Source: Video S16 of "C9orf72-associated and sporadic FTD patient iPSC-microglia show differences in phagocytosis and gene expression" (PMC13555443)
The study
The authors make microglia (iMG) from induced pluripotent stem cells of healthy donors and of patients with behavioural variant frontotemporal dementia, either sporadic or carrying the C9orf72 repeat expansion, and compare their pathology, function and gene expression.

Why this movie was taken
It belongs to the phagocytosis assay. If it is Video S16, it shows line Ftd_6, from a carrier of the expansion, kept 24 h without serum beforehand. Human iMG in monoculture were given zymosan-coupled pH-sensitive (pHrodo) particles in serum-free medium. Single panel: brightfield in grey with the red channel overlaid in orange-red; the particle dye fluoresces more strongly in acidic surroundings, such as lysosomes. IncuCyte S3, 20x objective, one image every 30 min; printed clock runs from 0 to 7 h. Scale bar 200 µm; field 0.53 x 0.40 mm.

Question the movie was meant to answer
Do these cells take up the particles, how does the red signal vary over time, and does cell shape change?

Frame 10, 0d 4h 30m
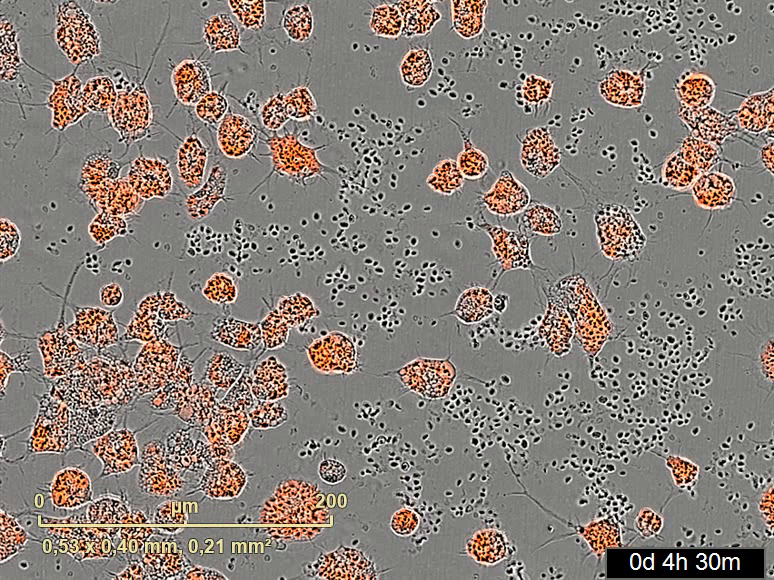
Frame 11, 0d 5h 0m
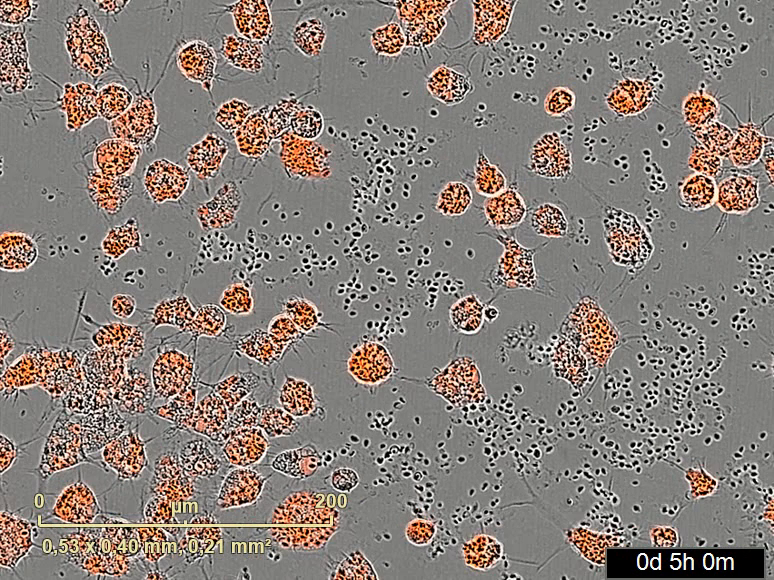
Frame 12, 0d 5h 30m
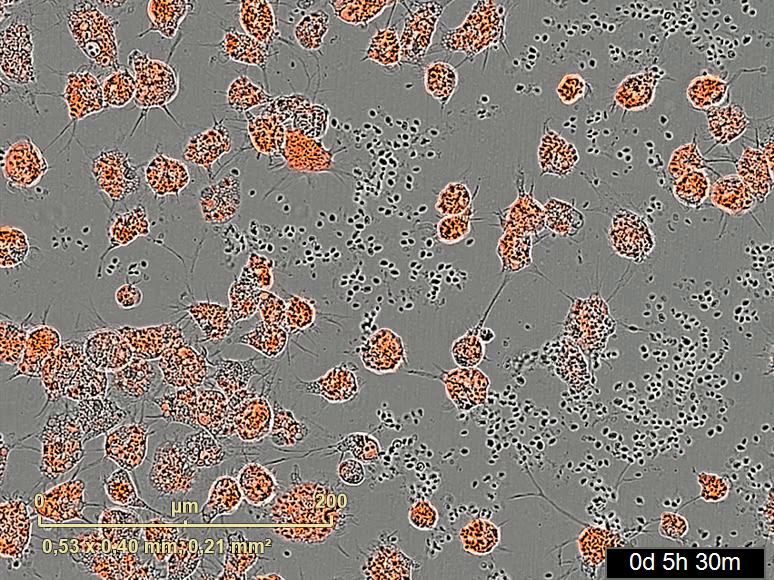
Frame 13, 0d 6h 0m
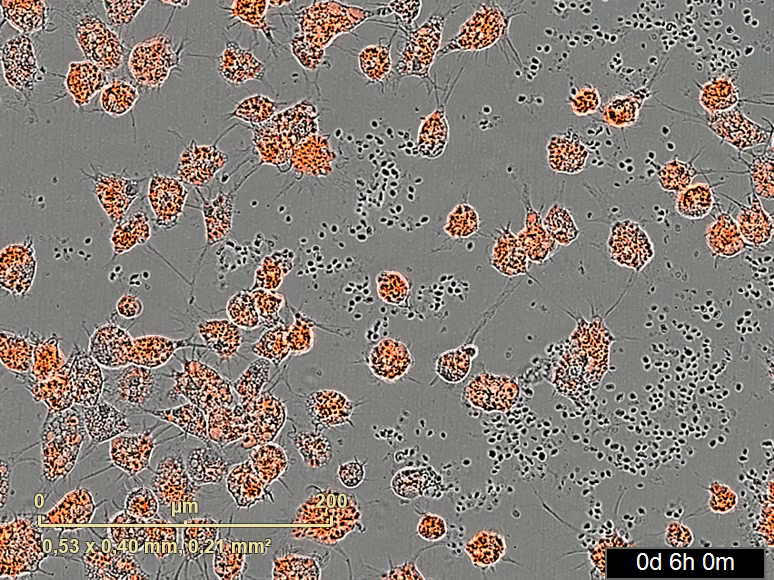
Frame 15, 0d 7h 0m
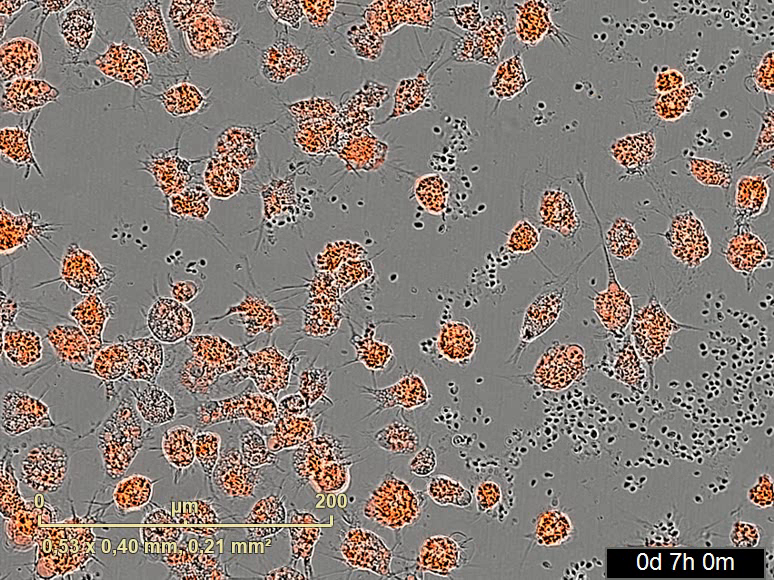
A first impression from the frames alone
A cell appears to bundle a loose particle clump and haul it to its body. Frames: at 6 h the cell has long processes reaching past a loose clump. At 6 h 30 min the clump is a compact ball beside a process. At 7 h the processes are gone and particles sit on the cell edge, about 25 µm from where the clump lay, while the cell hardly moved. Inference: adhesive processes first gathered the particles, then retracted with them. Gathering before hauling would be a feeding step distinct from crawling onto prey. Known: microglial filopodia can retract with myelin debris. The 30 min interval hides the actual pull.

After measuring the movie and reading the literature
Bead raft shifts bodily to one microglia
Once in this movie, within one half-hour gap, a raft of uneaten yeast particles turned and moved about 29 micrometres onto the edge of a nearly stationary human microglia; it kept its shape in the half-hour before, so no bundling was seen, and what moved it was not seen.

The force that moved the raft could not be tested: there is one image per 30 min and no membrane label. What can be tested is whether the same particles moved, whether the cell did, and whether bundling came first. This is one event in one movie; 0 of 5 other movies opened gave a convincing repeat, and several were poor tests.

The stage jumps almost 59 pixels in the interval, so raw positions mislead; two alignments agree to 0.1 px. Between 6.5 and 7 h a raft of particles leaves its place and appears on the lower margin of the upper cell. Matching the ring over nearly the whole frame at all angles favours a -25 degree turn and 28.6 um, by a small margin. A box confined to its lower rim and tail picks the same angle and place, 0.81 against 0.65 elsewhere, and lower particles agree one by one. The upper half alone does not match; its expected place overlaps the cell. The cell body shifts about 2 to 4 um. The reader's 25 um and near-stationary cell are therefore right.

Bundling is not supported. From 6 to 6.5 h the ring turns 20 degrees and shifts 7 um away from the cell as a unit. A ring is already visible at 3 h and moves rigidly from 4 to 5 h. Rigid tracking fails from 5 to 6 h, however, so continuity there is by eye and some reshaping occurred.

The cause is inferred. The long lower process vanishes in the interval, but at 6.5 h it runs clear of the raft; visible threads join the raft to the lower cell. Protrusions of the upper cell pulling it in is likeliest (60%). Unseen advance and recoil, release by the lower cell, and flow remain. The flow control is weak: by eye a neighbouring pair stays put, but template matching of the controls failed and one loose particle appears.

In mmc14 and mmc4 rafts also move as units, 6 to 13 um per frame, near cells that are often in contact or moving. The donor is inferred from file order, so nothing follows about disease.

The paper reports uptake and longer processes; Figure 6 plots red area and intensity, and I found no mention of particle transport. Filopodia pulling prey in by retraction is known, though macrophage filopodia failed to drag firmly attached bacteria. What remains new is a single example of a whole raft changing place.

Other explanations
1. The cell body or a lamella advanced, adhered and recoiled unseen within 30 min (20%). For: nothing was imaged in between. Against: little net cell displacement.
2. The lower cell pushed or released a raft under tension (10%). For: it was threaded to the raft at 6.5 h, and the raft moved away from the upper cell in the preceding interval. Against: the raft ended on the other cell's edge.
3. Flow or plate handling (8%). For: this step has the largest reframing, and one loose particle appears. Against: by eye a neighbouring pair stays within 4 um; the matching test of these controls failed.
4. Different particles (2%): opposed by the rotated match.
The bundle-then-haul sequence is not a supported rival: no compaction from 6 to 6.5 h. Gathering around 5 to 6 h remains possible.

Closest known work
Nearest opened: PMC3418574 (passages read), live confocal imaging in which a macrophage filopodium engulfs a myelin particle, retracts and pulls it in. Same: capture and retraction. Differs: one particle, mouse, membrane labelled, pull seen directly.
PMC6427835 (passages read): filopodia and lamellipodia extend and then retract with myelin debris, by actin/myosin contraction.
PMC3791455 (passages read): macrophage filopodia hold E. coli but do not haul surface-bound ones; cites earlier work on filopodia pulling targets to the cell body.
PMC1913848 (Kress 2007): could not be opened; known only by title and citation.
Left as new: one example of a whole multi-particle raft moving to a human iPSC microglia, pull unseen.

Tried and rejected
Unrotated patch matching (score >0.6) found no moved patch over 5 um in the main movie and so misses this event: uninformative as a negative.
The rotated scan flags many apparent moves; those of mmc10 and main frames 11 to 12 did not show a free raft crossing a gap by eye. It gives no trustworthy event rate.
The box on the particle string right of the ring matched better elsewhere.
Template matching of stationary particles failed at the key step.
Particle counts (18, then 16) are not identity evidence.

